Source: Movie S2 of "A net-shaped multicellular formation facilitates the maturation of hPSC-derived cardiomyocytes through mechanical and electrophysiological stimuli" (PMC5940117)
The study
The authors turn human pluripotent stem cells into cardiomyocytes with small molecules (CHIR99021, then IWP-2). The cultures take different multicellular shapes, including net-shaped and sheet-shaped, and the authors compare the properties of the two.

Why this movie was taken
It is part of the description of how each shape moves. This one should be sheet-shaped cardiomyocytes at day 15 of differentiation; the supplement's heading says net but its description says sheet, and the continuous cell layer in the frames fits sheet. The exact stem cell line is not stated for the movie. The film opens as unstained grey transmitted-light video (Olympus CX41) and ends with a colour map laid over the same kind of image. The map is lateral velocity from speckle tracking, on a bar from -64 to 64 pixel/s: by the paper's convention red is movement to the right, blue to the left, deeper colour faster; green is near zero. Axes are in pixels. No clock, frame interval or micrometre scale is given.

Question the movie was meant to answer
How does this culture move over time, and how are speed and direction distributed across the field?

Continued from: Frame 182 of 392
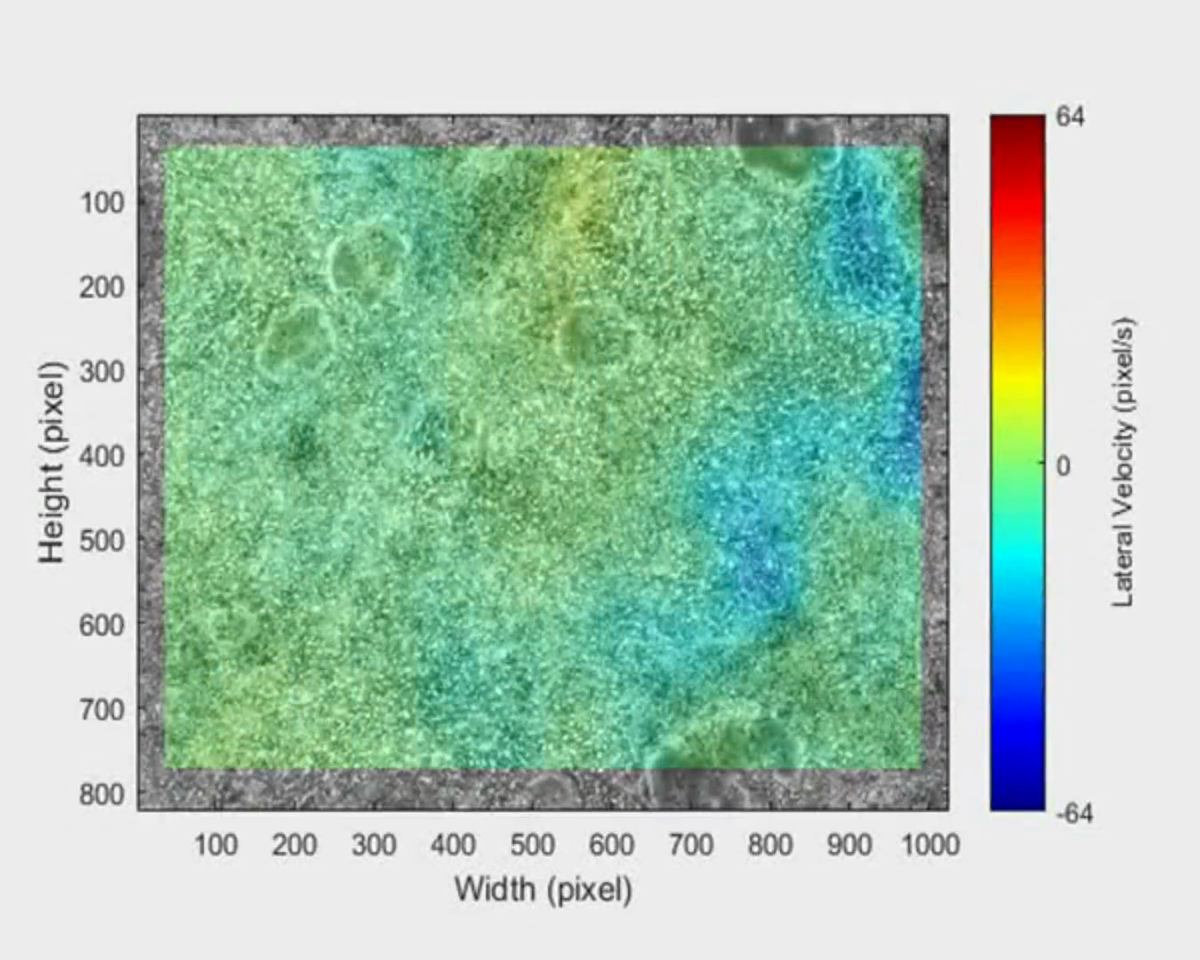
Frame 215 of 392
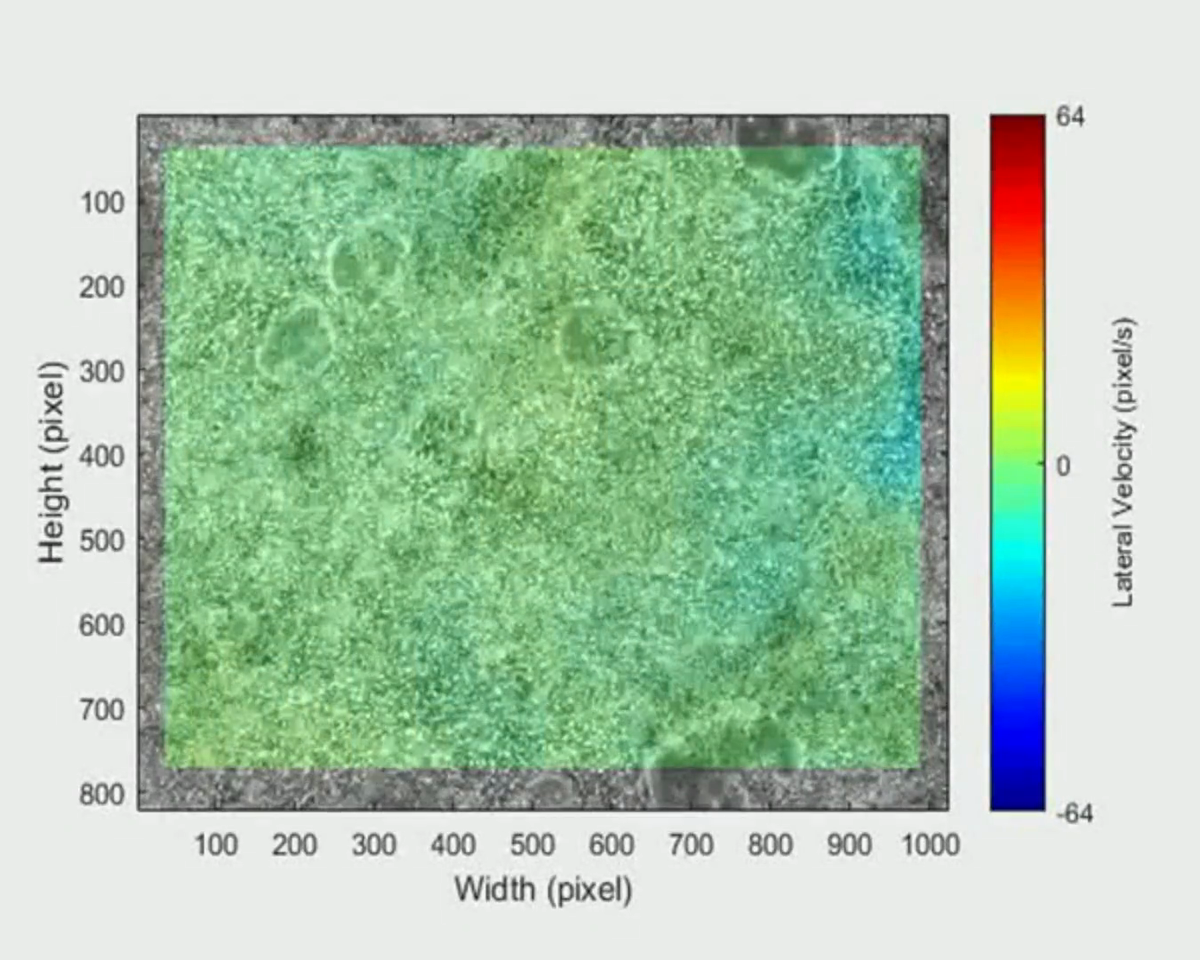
The sheet is coming to a near standstill as the relaxation dies away on the right. The domain right of centre slows first, from about 23 pixel/s leftward to 12 by frame 193, while the right margin and upper-right flank keep most of their speed until about frame 204. By frame 215 the margin has fallen to about 14 pixel/s, the domain right of centre to about 7, and most of the layer lies near zero.

The leftward regions fade largely in place, as expected when tissue loses elastic tension and approaches its resting position. The late slowing at the margin fits the delayed return of the right side in the unstained beats, so it probably reflects where the beat ends in this field, although the margin is also where tracking is least reliable.

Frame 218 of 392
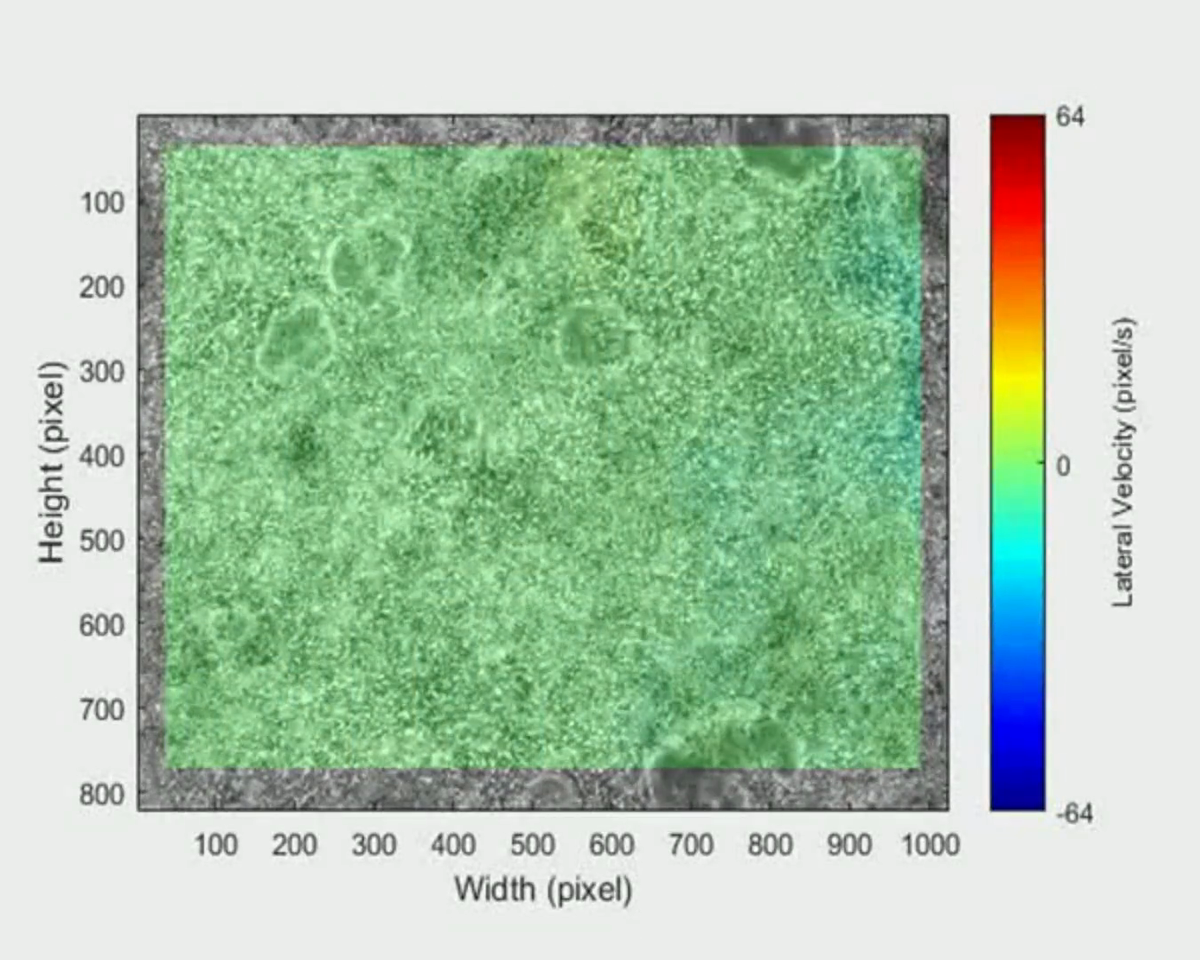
The sheet reaches its stillest state on the map so far, near the end of relaxation. In one map step, completed by frame 218, the right margin falls from about 14 to 7 pixel/s leftward, the domain right of centre to about 3, and the lower left and central band are within 1 or 2 pixel/s of zero. The margin and upper-right flank are the last to settle, and neither has reversed.

The residual speed falls smoothly with no new direction, which fits recoil running out as the last cells on the right take up their calcium and release their crossbridges. Because the motion before it had the directions of relaxation, this standstill is more likely the approach to diastole than peak shortening.

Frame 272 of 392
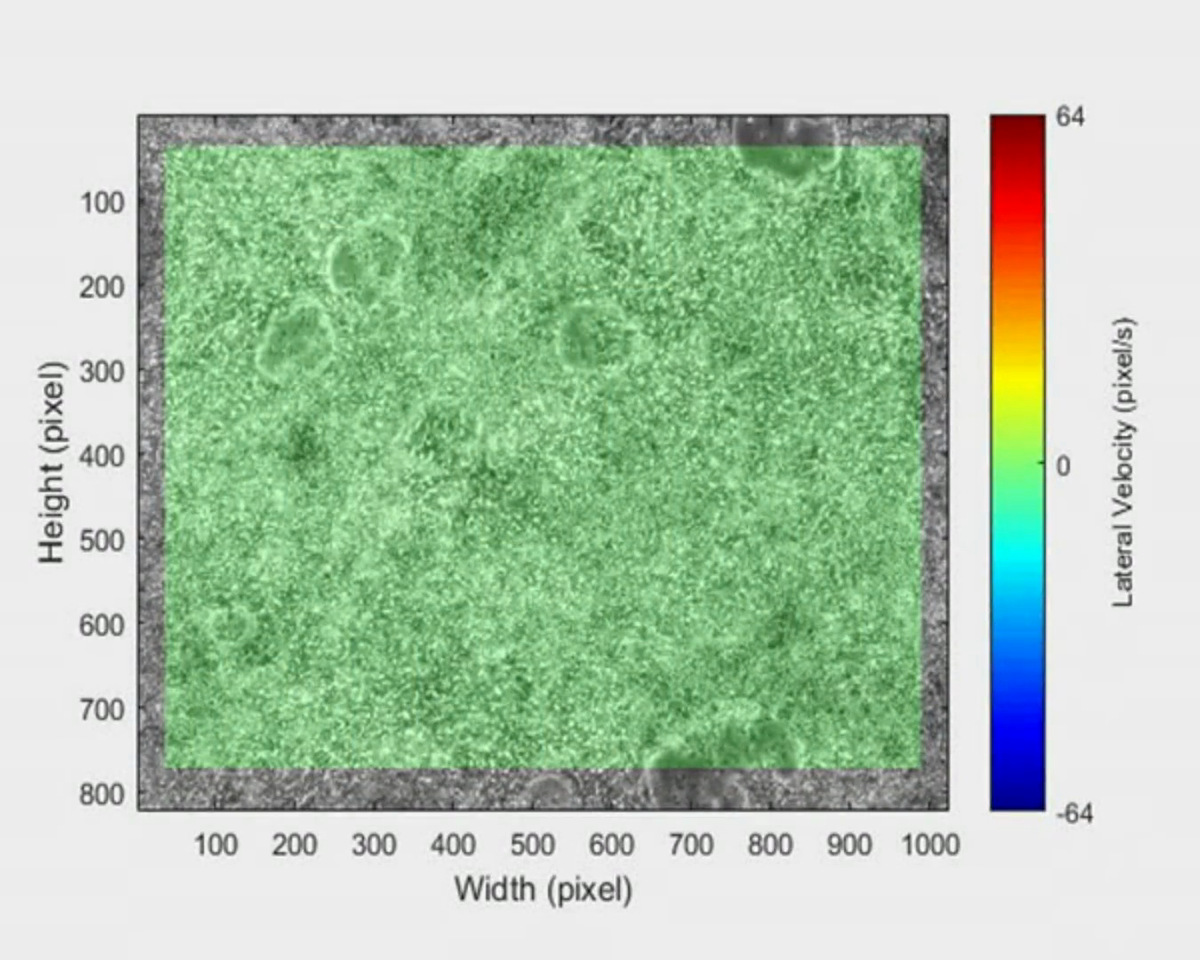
The sheet settles into diastole, with no reversal of its last stroke. By frame 236 the remaining leftward drift on the right side is at most about 5 pixel/s, by 245 about 2, and by frame 272 the map is at zero everywhere, including the right margin. The faint spots that reappear on the right at 254 to 263 reach only about 3 pixel/s and are too small to call a beat; slow creep or tracking noise would explain them.

Stillness held over several map updates after a decaying tail fits rest between beats, as in the quiet intervals of the unstained film, where the tissue stayed for 10 to 12 frames at the positions it had recoiled to. Calcium is probably low and crossbridge force small across the layer, although the map itself reports only motion.

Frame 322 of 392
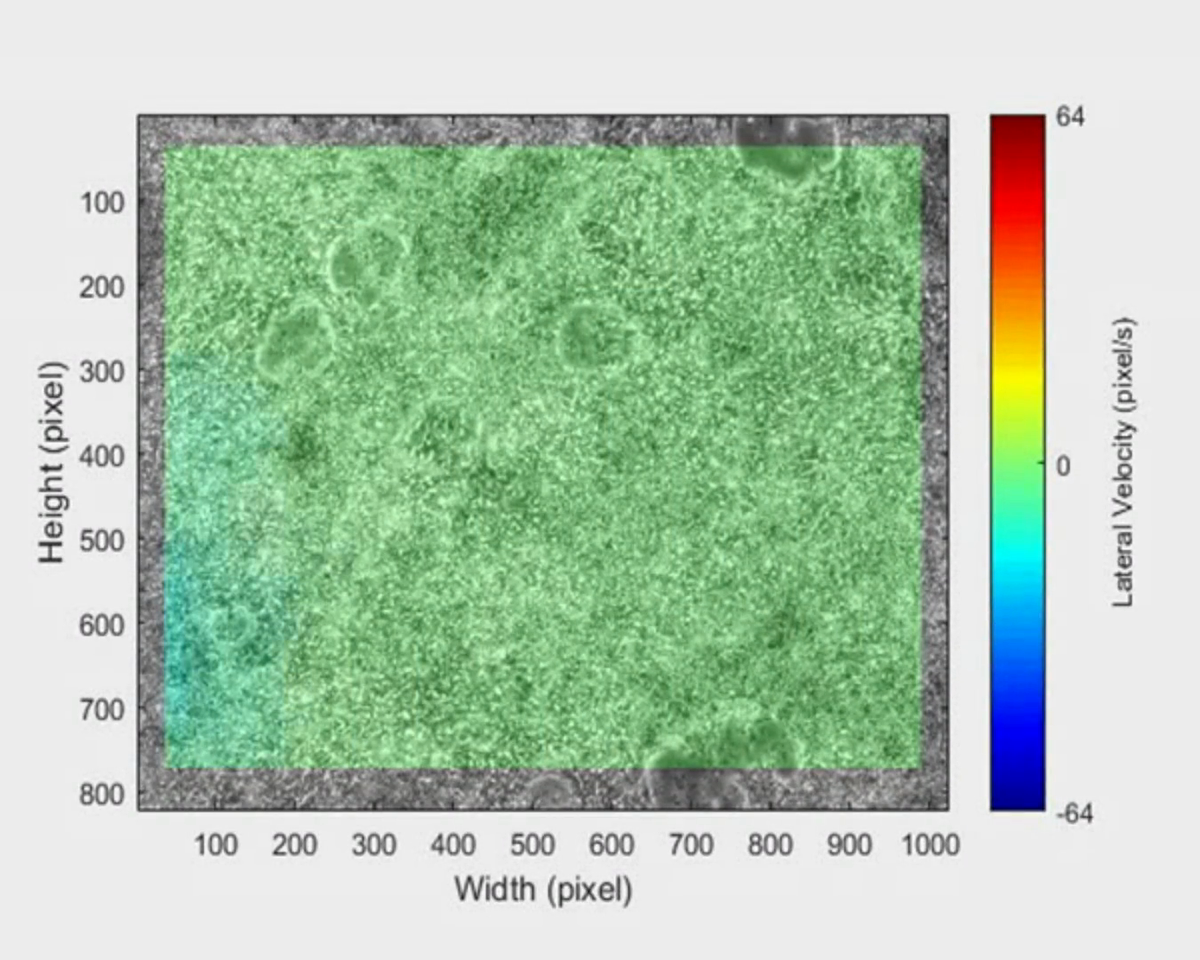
The sheet breaks its rest with a new contraction that begins on its lower-left flank. The layer stays at zero velocity through frame 314; at frame 322 cells along the lower two-thirds of this flank move left at up to about 10 to 13 pixel/s, fastest at the outer margin, while the rest stays still. Cardiomyocytes at or beyond that margin are probably shortening and pulling their neighbours toward them, stretching the quiet tissue at the domain's inner border.

Each beat of the unstained film began in this place and direction, so this is very likely the onset of the next beat rather than a tracking fault at the edge. It also fits excitation entering the field from the lower left, although a passive pull from contracting tissue just outside the field would look the same at first.

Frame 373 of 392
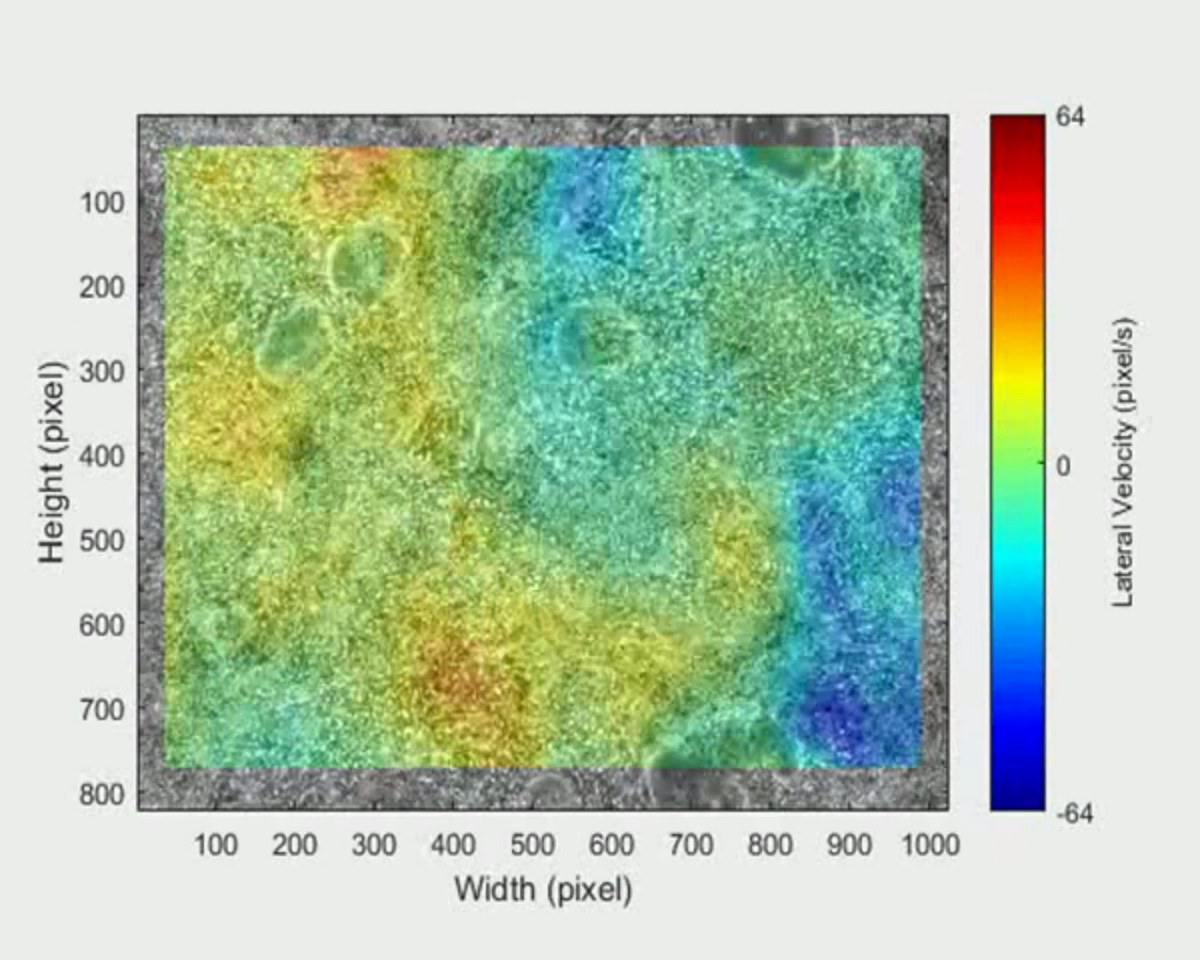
The contraction sweeps the sheet from lower left to right, which fits shortening that follows excitation through gap junctions. Lower-left cells move left at about 60 pixel/s by frame 334; an oblique central band follows by 346 at about 40, and by 358 the top of the band reaches about 60 while the right side moves left at about 45. By 373 the leftward motion remains strongest at the lower right, at about 40. Activated cells probably shorten and pull tissue not yet activated back toward them.

Behind the front the tissue reverses: upper-left cells move right at up to about 25 pixel/s by frame 358, and the lower centre likewise by 373, probably drawn forward as the next cells shorten. The interior of the middle patch stays near zero beside fast cells, as a gap would. The unstained beats show the same sequence in single frames. Matching their displacements to these velocities puts each map step at about one thirtieth of a second, so the front crosses in roughly a tenth of a second. A conduction velocity would still need a length scale.

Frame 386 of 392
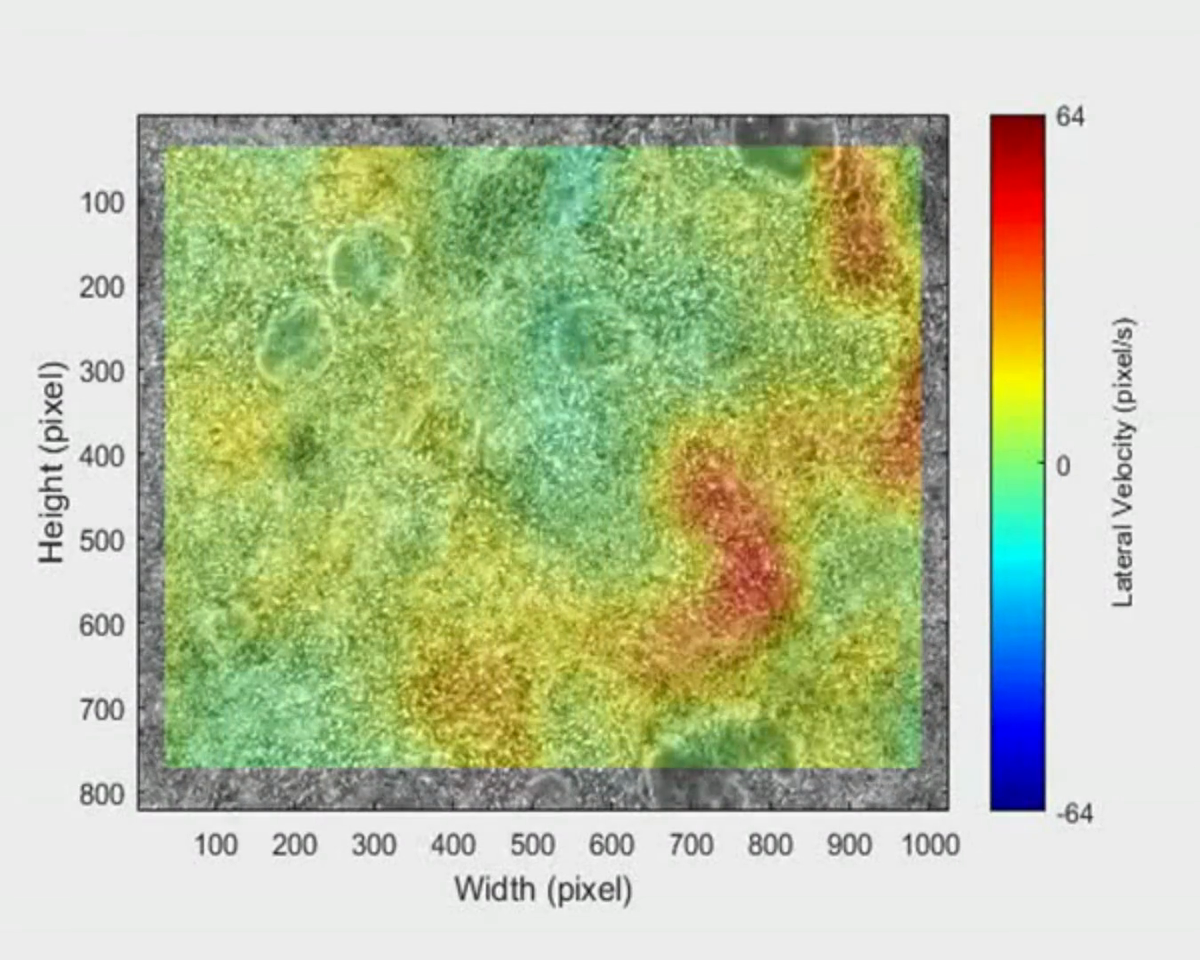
The leftward pull has passed through the right side, and the tissue there now swings right. In one map step, completed by frame 382 and then held, lower-right cells go from about 40 pixel/s leftward to rest or slow rightward motion. A crescent just inside them turns rightward at up to about 40, and cells at the upper right and right margin move right at about 30. The upper left and lower centre keep moving right more slowly, and the central band is nearly still.

This is probably the second half of the contraction rather than relaxation. In every unstained beat the matching rightward swing carried right-hand cells past their resting positions while the lower-left and central cells were still held contracted. Late-activated cells farther right, perhaps outside the field, shortening and drawing their neighbours toward them would do that; elastic recoil from the leftward stretch may start the movement but should not carry it beyond rest. The tissue between the crescent and the held centre is probably being stretched.

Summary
The sheet beats regularly as one coupled contractile tissue whose regions move at different times and in different directions. In beating cardiomyocyte cultures generally, excitation passes through gap junctions, calcium triggers actin-myosin shortening, and cell-cell junctions transmit the pull. The unstained segment (frames 1 to 145) opens on a still picture of probably contracted tissue, relaxes at frames 25 to 33, and then shows contractions starting at frames 46, 79, about 110 and 143. Each starts at the lower left, reaches the centre and then the right side within three or four frames, and each completed one relaxes in the same order, back to the same resting positions. Shifts are small, at most about 0.4 per cent of the field's width. The map (from frame 146) shows one such cycle slowed about twelvefold: relaxation (146 to about 242), rest (to 314), and the next contraction (322 to the end), which is still unfinished.

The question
Largely answered for lateral motion. Contraction crosses the field from lower left to right at up to about 60 pixel/s leftward, followed by rightward motion of up to about 40 pixel/s on the right side. Relaxation is slower, at up to about 30 pixel/s, with opposed domains that fade on the left and centre first and on the right last. Beats recur about every 32 frames of the unstained film. No clock is given, but matching tissue displacement to mapped velocity implies about one thirtieth of a second per frame, so roughly one beat per second; this is an inference. There is no micrometre scale, so conduction speed and physical speed remain unknown. Vertical motion, absent from the map, is about as large as lateral motion in the unstained beats, so the map shows only part of the movement. Contraction and excitation are inferred from motion.

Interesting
First, right-hand cells move left toward the wave's origin, then swing right past their resting positions and stay there while the left is already relaxing. Early-activated cells may stretch later ones, and tissue farther right then shortens and pulls back. Confident in the sequence, which repeats in three beats; moderately confident in the cause. Combine voltage mapping with tracking in a wider field, pace from the opposite side, and partially block gap junctions.

Second, relaxation nearly mirrors contraction: the rightward pattern at frame 386 is close to the reverse of the leftward one at frames 170 to 182, and relaxation follows the order of activation. In another hiPSC-cardiomyocyte sheet, spontaneous contraction started at several sites and relaxation began at the centre (PMC7511828), so the order seen here may depend on where excitation enters and which part of the culture is filmed. Moderately confident; image calcium together with motion over the whole sheet.

Third, the domains are separated by sharp velocity gradients that recur beat after beat, perhaps reflecting fixed differences in stiffness, adhesion or cardiomyocyte content. Low confidence in the cause; stain troponin T and fibroblast markers in the mapped field, measure local stiffness, and repeat tracking with beads.

